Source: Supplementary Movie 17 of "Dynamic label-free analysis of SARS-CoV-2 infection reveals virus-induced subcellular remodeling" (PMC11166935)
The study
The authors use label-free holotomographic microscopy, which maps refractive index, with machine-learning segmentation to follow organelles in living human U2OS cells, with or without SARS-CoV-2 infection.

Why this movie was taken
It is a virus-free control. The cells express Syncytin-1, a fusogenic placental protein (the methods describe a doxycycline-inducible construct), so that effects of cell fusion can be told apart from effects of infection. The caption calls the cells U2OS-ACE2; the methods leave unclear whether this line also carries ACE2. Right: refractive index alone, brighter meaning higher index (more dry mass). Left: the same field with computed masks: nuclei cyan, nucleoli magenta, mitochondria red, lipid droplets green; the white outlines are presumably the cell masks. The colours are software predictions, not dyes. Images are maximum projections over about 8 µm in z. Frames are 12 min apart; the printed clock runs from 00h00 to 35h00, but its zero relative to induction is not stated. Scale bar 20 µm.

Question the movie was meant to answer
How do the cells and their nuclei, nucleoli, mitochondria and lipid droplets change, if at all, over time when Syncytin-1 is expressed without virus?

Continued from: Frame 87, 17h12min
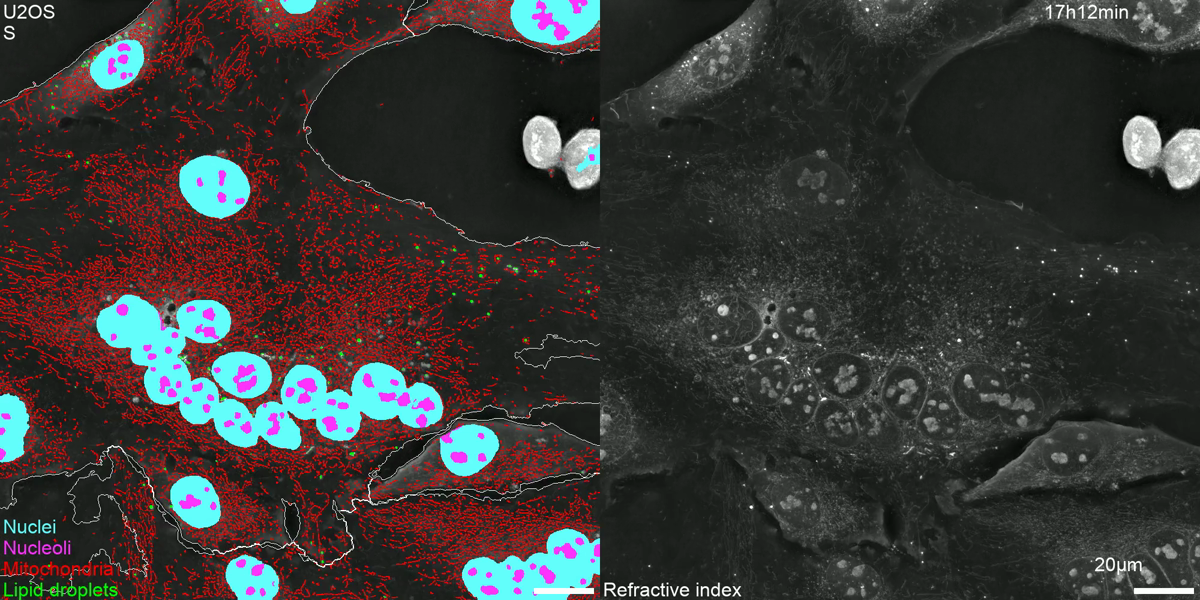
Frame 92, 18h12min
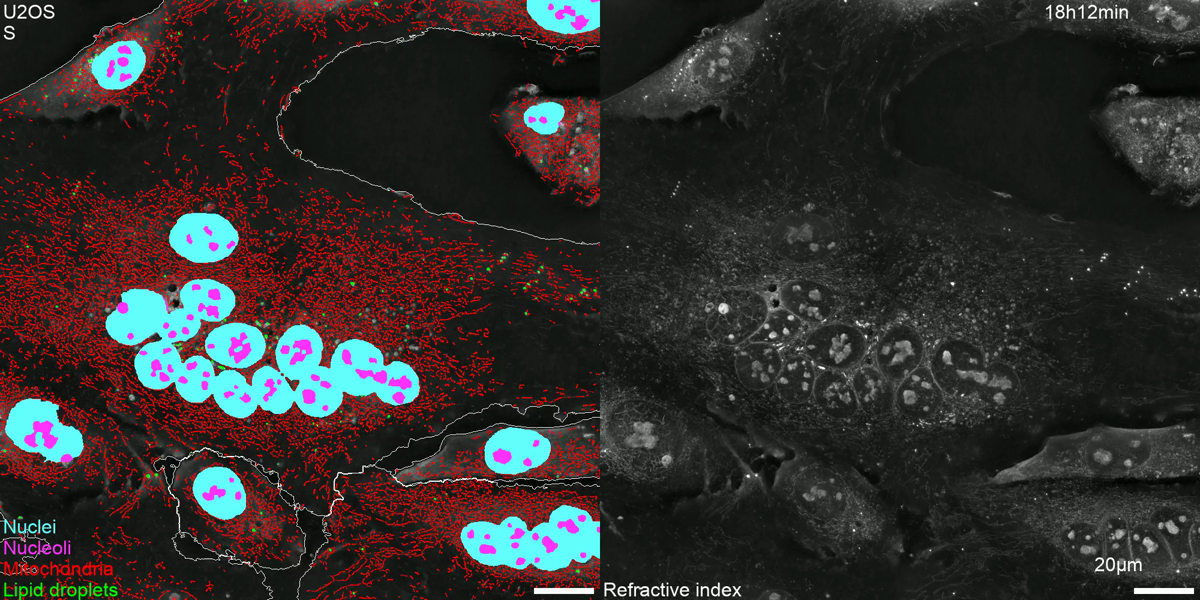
The syncytium spends this hour gathering its contents inward and shows no clear new fusion. The lagging upper nucleus moves roughly 15 to 20 µm toward the arc, while the arc's right end shifts back toward the others, so all thirteen nuclei converge. Their rims and nucleoli stay distinct, and tight packing still has not produced nuclear fusion. Mitochondria largely clear from the thin upper bridge and its free margin draws back, probably because motor-driven gathering combines with contraction of the periphery.

Neighbours stay outside. The lower-left neighbour is fully outlined by 18h00, with gaps and strands beside it, so the faded border at 17h12 was no fusion. The droplet-rich upper-left cell shows a ragged lower edge, with gaps opening there by 17h48, and an intermittently redrawn border.

At the lower right, the separately bounded second syncytium brings more of its tight row of nuclei into view. The upper-right daughters respread by 17h48, when nucleoli are again detected, but remain pressed together.

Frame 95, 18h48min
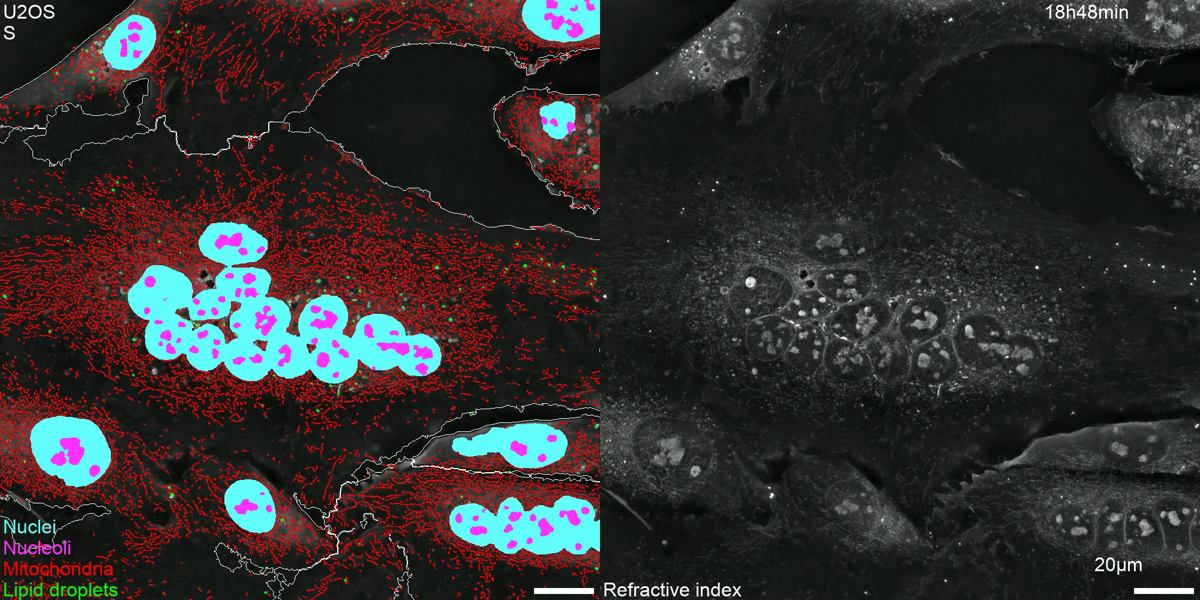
The syncytium completes its gathering: the arc of nuclei folds into a compact cluster, and the thirteenth nucleus reaches it by 18h48. The last gap closes mainly because the other twelve move about 8 µm up toward it, while the neighbours below shift the other way, so this is not a shift of the whole field. Mutual pulling through shared microtubules could explain it, as could contraction of the whole cell. Separate rims and nucleoli persist, with lipid droplets in the spaces between nuclei.

Mitochondria follow the nuclei. They thin out below the cluster by 18h36, leaving a low-index peripheral band, so the cytoplasm becomes more polarised into a crowded centre and thin margin.

The droplet-rich upper-left cell stays separate: from 18h24 a border is drawn toward the syncytium, though its position wanders, and gaps persist along that cell's ragged edge. The lower neighbour's outline flickers, but visible gaps still argue against fusion.

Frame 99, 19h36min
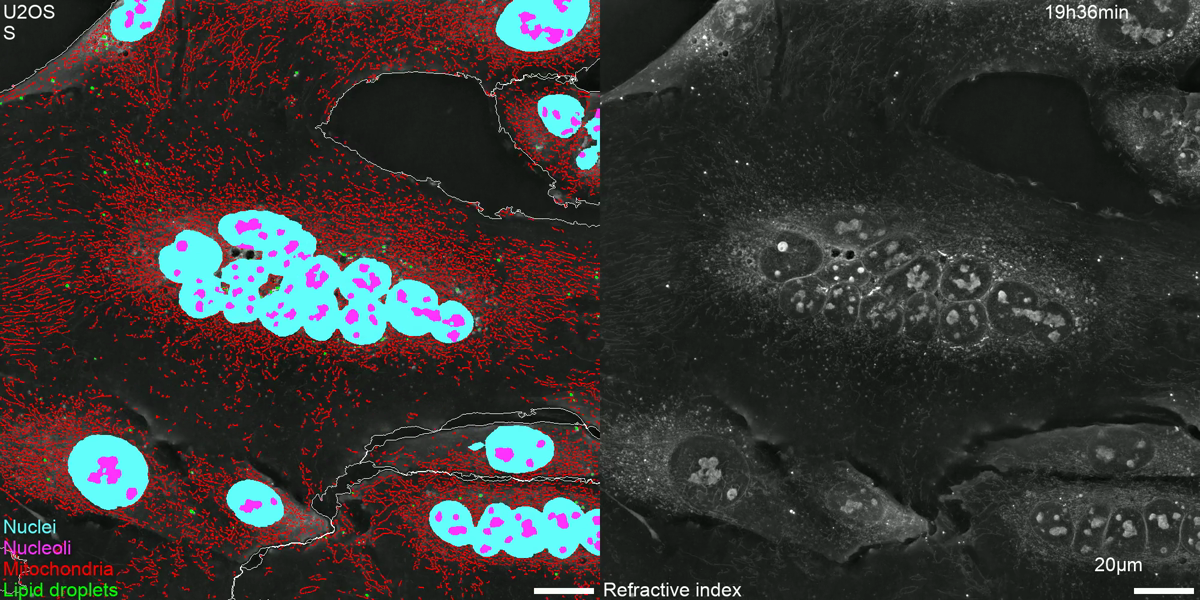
The syncytium now moves its nuclei as one packed body. Twelve nuclei and the vacuoles among them shift roughly 15 µm up and to the right, while the uppermost nucleus moves less, so the others close up beneath it. Neighbours below do not follow, which rules out simple field drift. The nuclei are probably held together by shared microtubules and pulled, or carried by cytoplasm as the periphery rearranges. Thirteen nuclei remain, with separate rims and nucleoli even where masks merge.

Mitochondria follow: they thin out progressively below the cluster, widening the organelle-poor band, and stay dense around the nuclei. Lipid droplets remain small and sparse between and beside the nuclei.

Above, gaps along the droplet-rich cell's ragged edge close by 19h12, and mitochondrial threads repopulate the thin bridge. Borders are redrawn through 19h24 and vanish only at 19h36, so renewed contact is clear but fusion is tentative. The lower neighbours still show gaps, and the lower-right row of nuclei stays separately bounded.

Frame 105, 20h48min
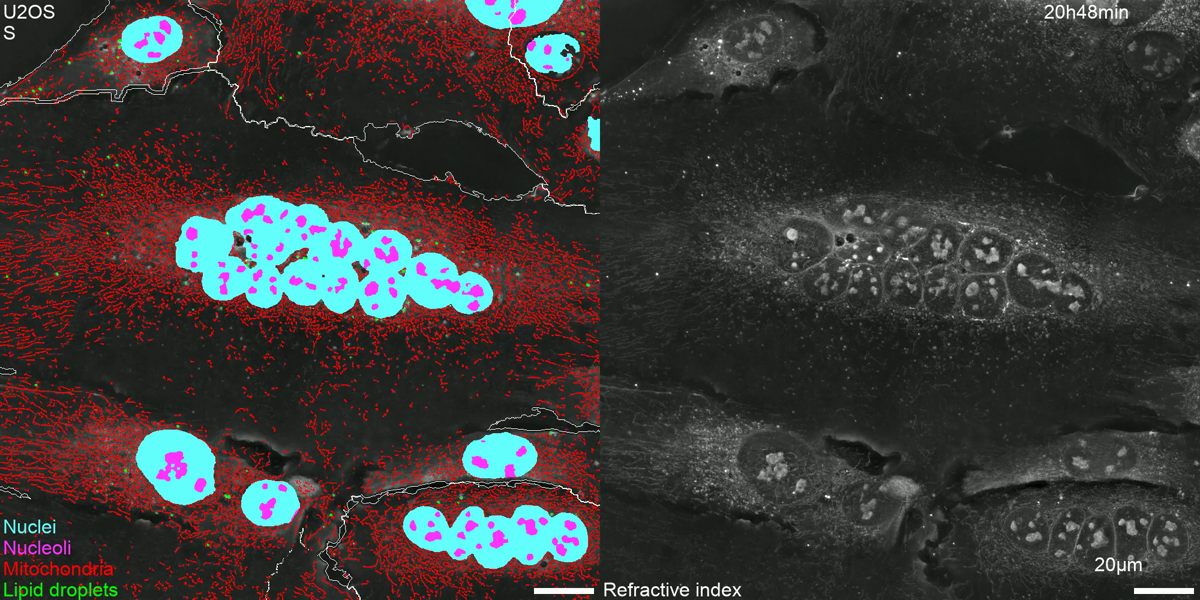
The syncytium settles into an elongated, polarised layout. The nuclear pack travels about 10 µm more up and to the right, mostly before 20h24, and its right end rises more than its left, so two tight rows now lie more nearly along the cell's long axis. Rims and nucleoli stay distinct around the shared core of vacuoles and droplets. Mitochondria hug the pack and run as parallel threads toward the tapering ends, while the flanks empty further, probably because microtubules run lengthwise.

Above, fusion probably continues outside this syncytium. The nearer upper-right daughter loses its border with the large-nucleus cell over it between 19h36 and 20h24; mitochondria fill the former boundary, its dense cytoplasm thins to match, and its nucleus then moves with that cell. Its sister stays dense and separate. The open substrate gap shrinks as these margins spread. The upper bridge also clears from about 20h00 and ragged gaps reopen. By 20h48 the droplet-rich cell is outlined again, so contact there has not led to fusion.

Below, the large-nucleus cell's nucleus travels roughly 20 µm toward its smaller neighbour's. Outlines between them flicker, so migration or early fusion remain possible. The second syncytium shows five lined-up nuclei behind a persistent upper border.

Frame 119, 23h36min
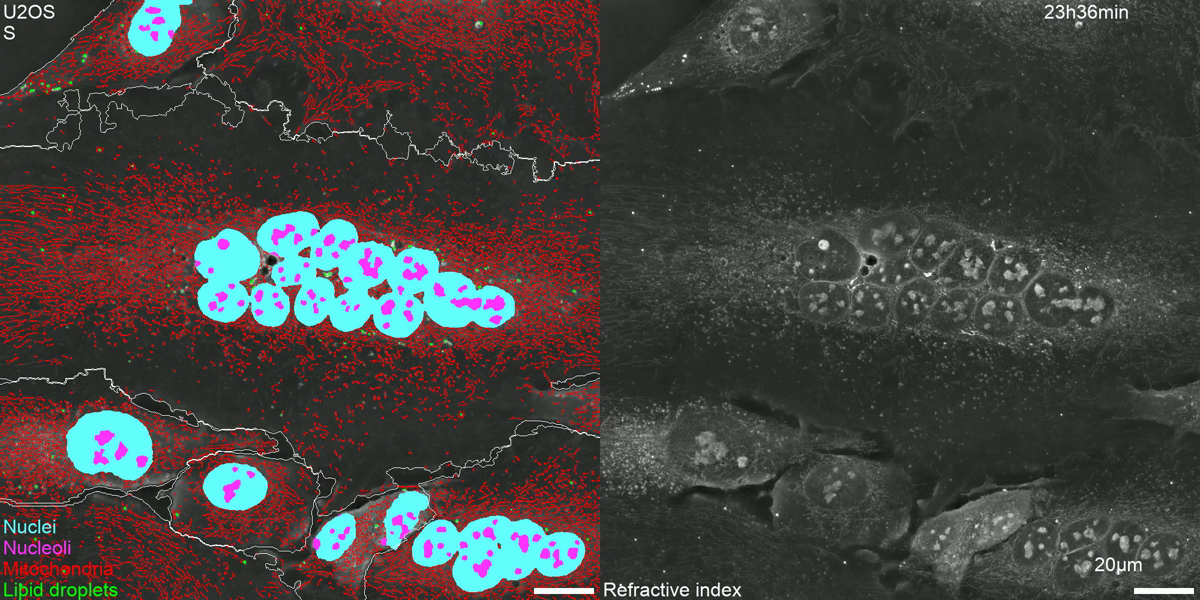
The main syncytium holds its layout while unfused neighbours keep cycling. Its thirteen nuclei stay distinct; the pack holds still until about 22h24, then drifts less than 10 µm down and to the right, and small gaps open along the lower row. Mitochondria still crowd the pack and its long axis, so the gathered state is stable. Two main vacuoles persist between the nuclei.

The mononucleate cell above the second syncytium divides: it is spread at 21h24, round by 21h36 and a doublet at 22h00. One daughter respreads first; both have nuclei and nucleoli by 23h12. They remain dense against the syncytium, so fusion is not evident. No syncytial nucleus visibly enters mitosis, which could reflect cell-cycle exit, as in trophoblasts, but the time is short.

The large-nucleus cell and its small neighbour now have gaps and sharp edges between them, making the suggested fusion unlikely. Above, the substrate gap closes by 21h24, but the border there vanishes and is redrawn at 23h36, leaving fusion unresolved.

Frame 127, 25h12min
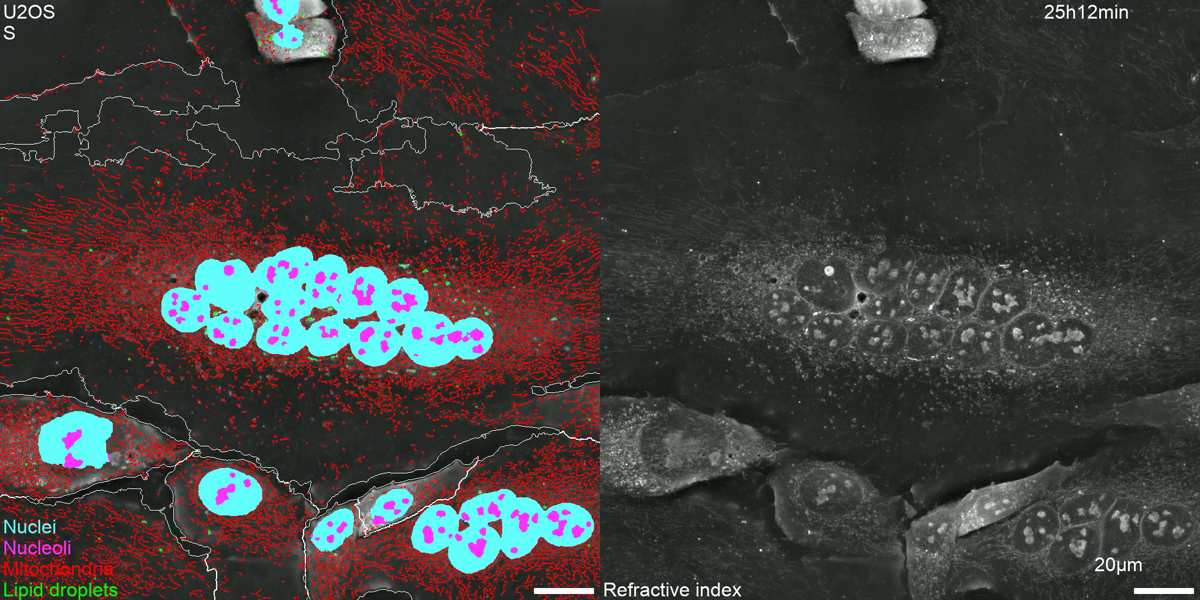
The droplet-rich upper-left cell divides as an independent cell, which argues strongly that it never joined the syncytium, despite long contact. Its nucleus turns mottled at 24h12, it is round and dense with a chromosome-like bar by 24h24, and a doublet by 24h36; its daughters are flattening at 25h00 and still pressed together. No syncytial nucleus visibly follows it into mitosis, as expected if they do not share a cytoplasm.

The large-nucleus cell changes differently. At 25h12 its margin draws in and its cytoplasm becomes denser, and the large irregular nucleolus blurs into a broad central mass. The smaller nucleolus beside it stays discrete and no chromosome bar forms, so retraction and thickening explain this better than mitosis.

The syncytium shifts its thirteen nuclei about 10 µm down and left, while its lower neighbours do not move down with it. The lower-left nucleus slides outward from beneath the large one by 24h12, so the pack can rearrange internally, probably under changing microtubule forces. Rims and nucleoli persist, and mitochondria stay dense around it. Below, one dense daughter elongates behind its own border against the second syncytium.

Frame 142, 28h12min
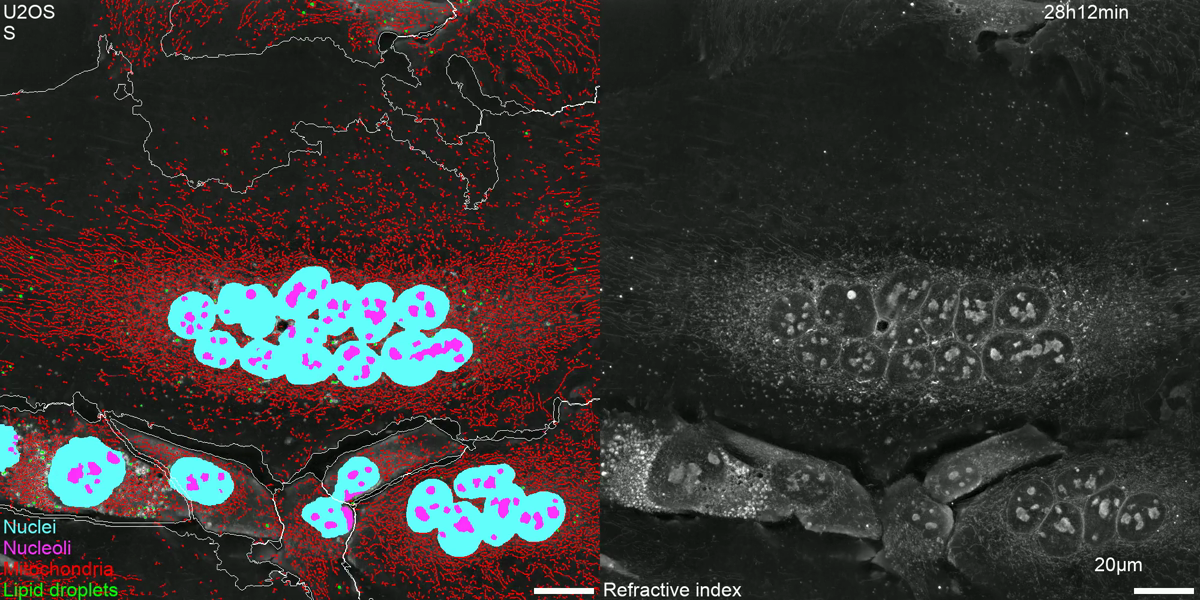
The large-nucleus cell keeps its interphase nucleus while its cytoplasm fills with granules. Its blurred central nucleolus sharpens again into lobes by 26h48, and a smaller nucleolus is present throughout. No rounding or furrow appears, so nothing shows an attempted division. Its high-index granules, already dense on one side, enlarge and spread around the nucleus by 28h12; some are masked as lipid droplets, perhaps through fat storage or stress. A second nucleus enters at its cropped left edge, so fusion is undecided.

The syncytium keeps thirteen nuclei but packs them more compactly: the lower row slides left and the upper right end moves outward, aligning the rows, probably under microtubule forces. One large, pale nucleus retains a compact, spherical body, probably its nucleolus, beside nuclei with irregular ones, so sharing cytoplasm has not made nucleoli uniform. The central vacuoles reduce mainly to one.

The droplet-rich cell's daughters respread by 26h48. Those beside the second syncytium flatten and lose index, while its nuclei remain separately bounded.

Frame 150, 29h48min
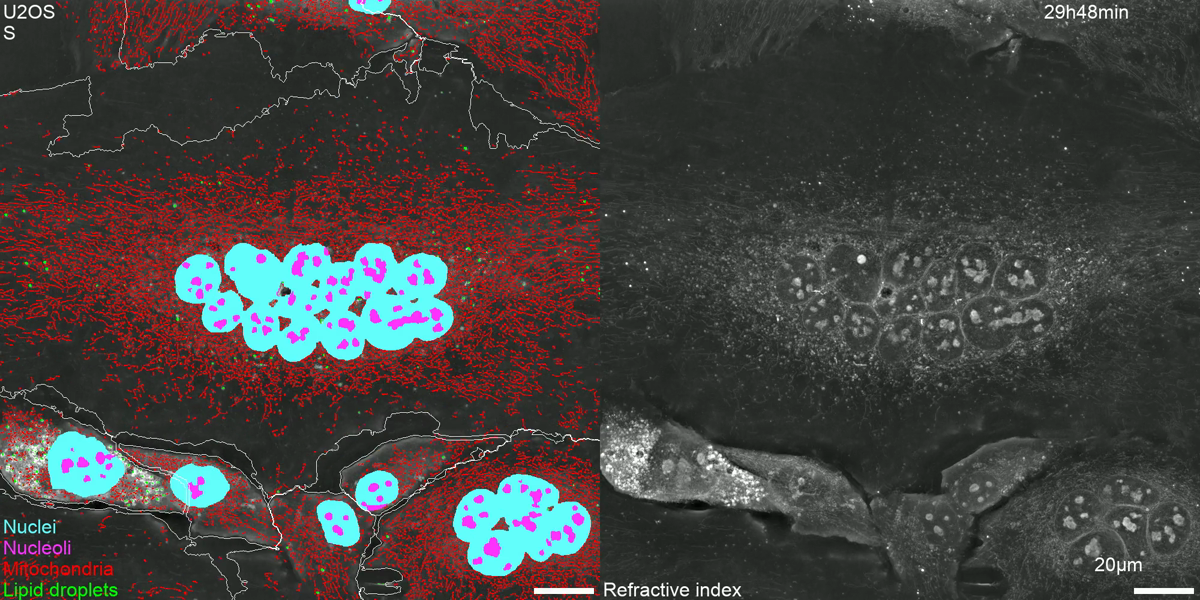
The syncytium moves its whole nuclear pack about 10 µm upward, gradually over the interval, and draws it in. The two rows shorten by several micrometres, their middle nuclei interlock with small gaps opening between them, and the protruding upper nucleus sinks back toward its row. Cells below do not follow, so this is internal repositioning, probably by microtubule motors or cytoplasmic flow. Mitochondria advance ahead of the pack and still surround it. Thirteen nuclei keep separate rims and nucleoli, and the pale one still carries its single bright body, a compacted nucleolus or possibly an overlying droplet.

The large-nucleus cell becomes narrower and denser, and its granules crowd into a tapering end past the nucleus. Its small neighbour stays dim, with few granules and a sharp edge between them, so fusion there is unlikely. The nucleus at its left edge is gone by 28h48, so it was probably another cell's.

The second syncytium's nuclei shift rightward and round into a rosette, still bounded, showing the same clustering.

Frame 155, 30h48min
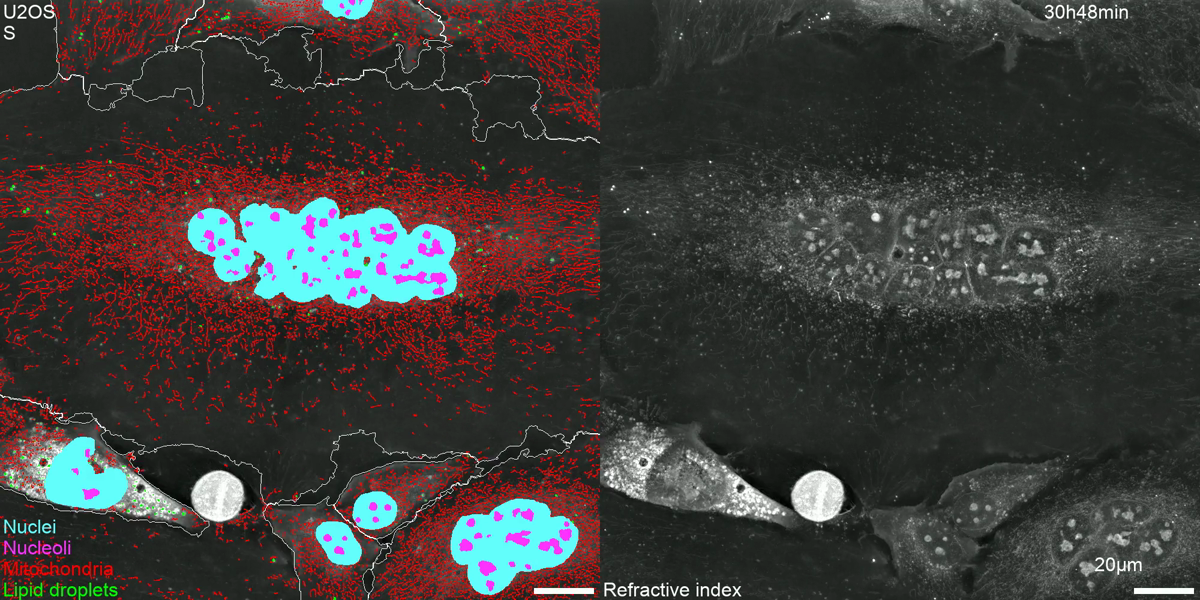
The small neighbour of the granule-filled large-nucleus cell enters mitosis. It is still spread at 30h12, pulls in to a dense lens by 30h24, is a ball by 30h36, and shows a metaphase-like chromosome bar at 30h48. Cortical actomyosin tension and adhesion loss probably drive this rounding, and the nucleolar mask disappears with the nuclear mask as the nucleus reorganises. The granular cell does not follow, supporting the view that they never shared cytoplasm. Its tapering end extends toward the rounded cell, and small dark vacuoles are now clear among its granules. Its nucleus is irregularly masked, so its condition remains uncertain.

The main syncytium carries its nuclear pack another 15 µm or so upward at a steady pace, while the cells below shift slightly the other way. The nuclei press closer, with straight borders between many of them, but show no clear merging. Mitochondria again thin out behind the pack, leaving scattered threads, consistent with shared microtubule transport or flow. The second syncytium's rosette also tightens, closing its central gap.

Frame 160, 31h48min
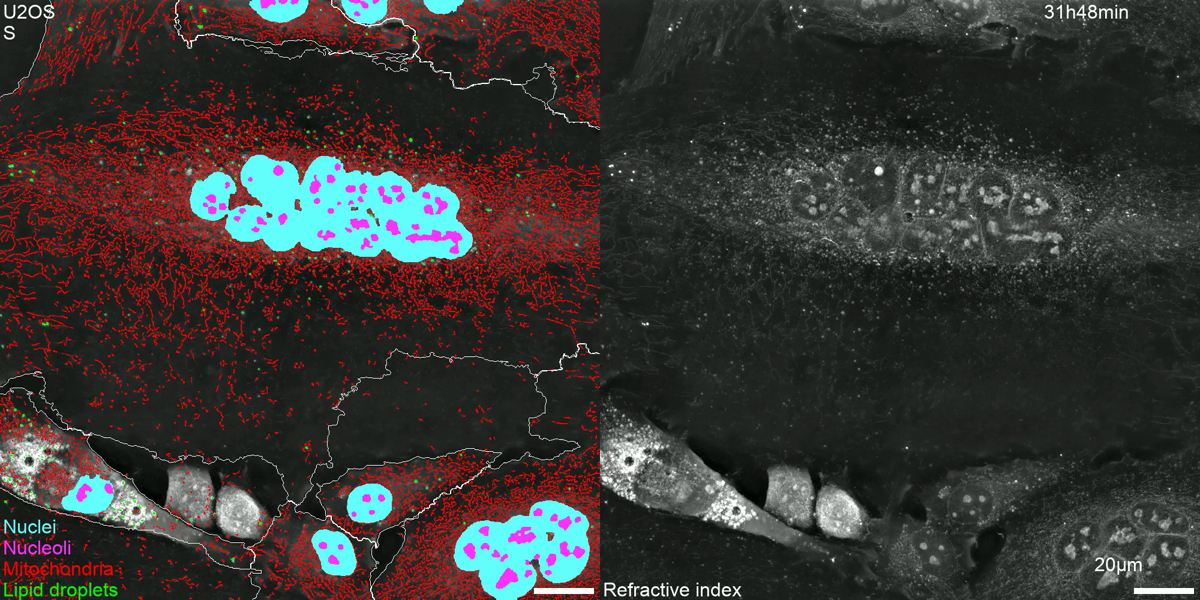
The small neighbour completes mitosis: its metaphase bar at 30h48 has become two round daughters by 31h00, too fast to catch the furrow. By 31h48 both daughters are widening and losing index as they respread, the left one faster. No nuclear masks have returned. They keep sharp edges against each other and the granular cell, whose tapering end now extends past them. That cell's nuclear mask shrinks although a smooth nuclear region persists, so nuclear loss cannot be inferred.

The main syncytium carries its pack another 15 µm or so upward, slowing toward the end, while cells above shift slightly the opposite way. The nuclei rearrange as they travel: the two leftmost separate as the lower one tucks into the lower row. Mitochondrial threads trailing behind lie roughly along the direction of travel, probably on microtubules linking pack and rear margin. Wandering outlines there match no refractive-index border.

The second syncytium's rosette loosens again, so its tightening was reversible.

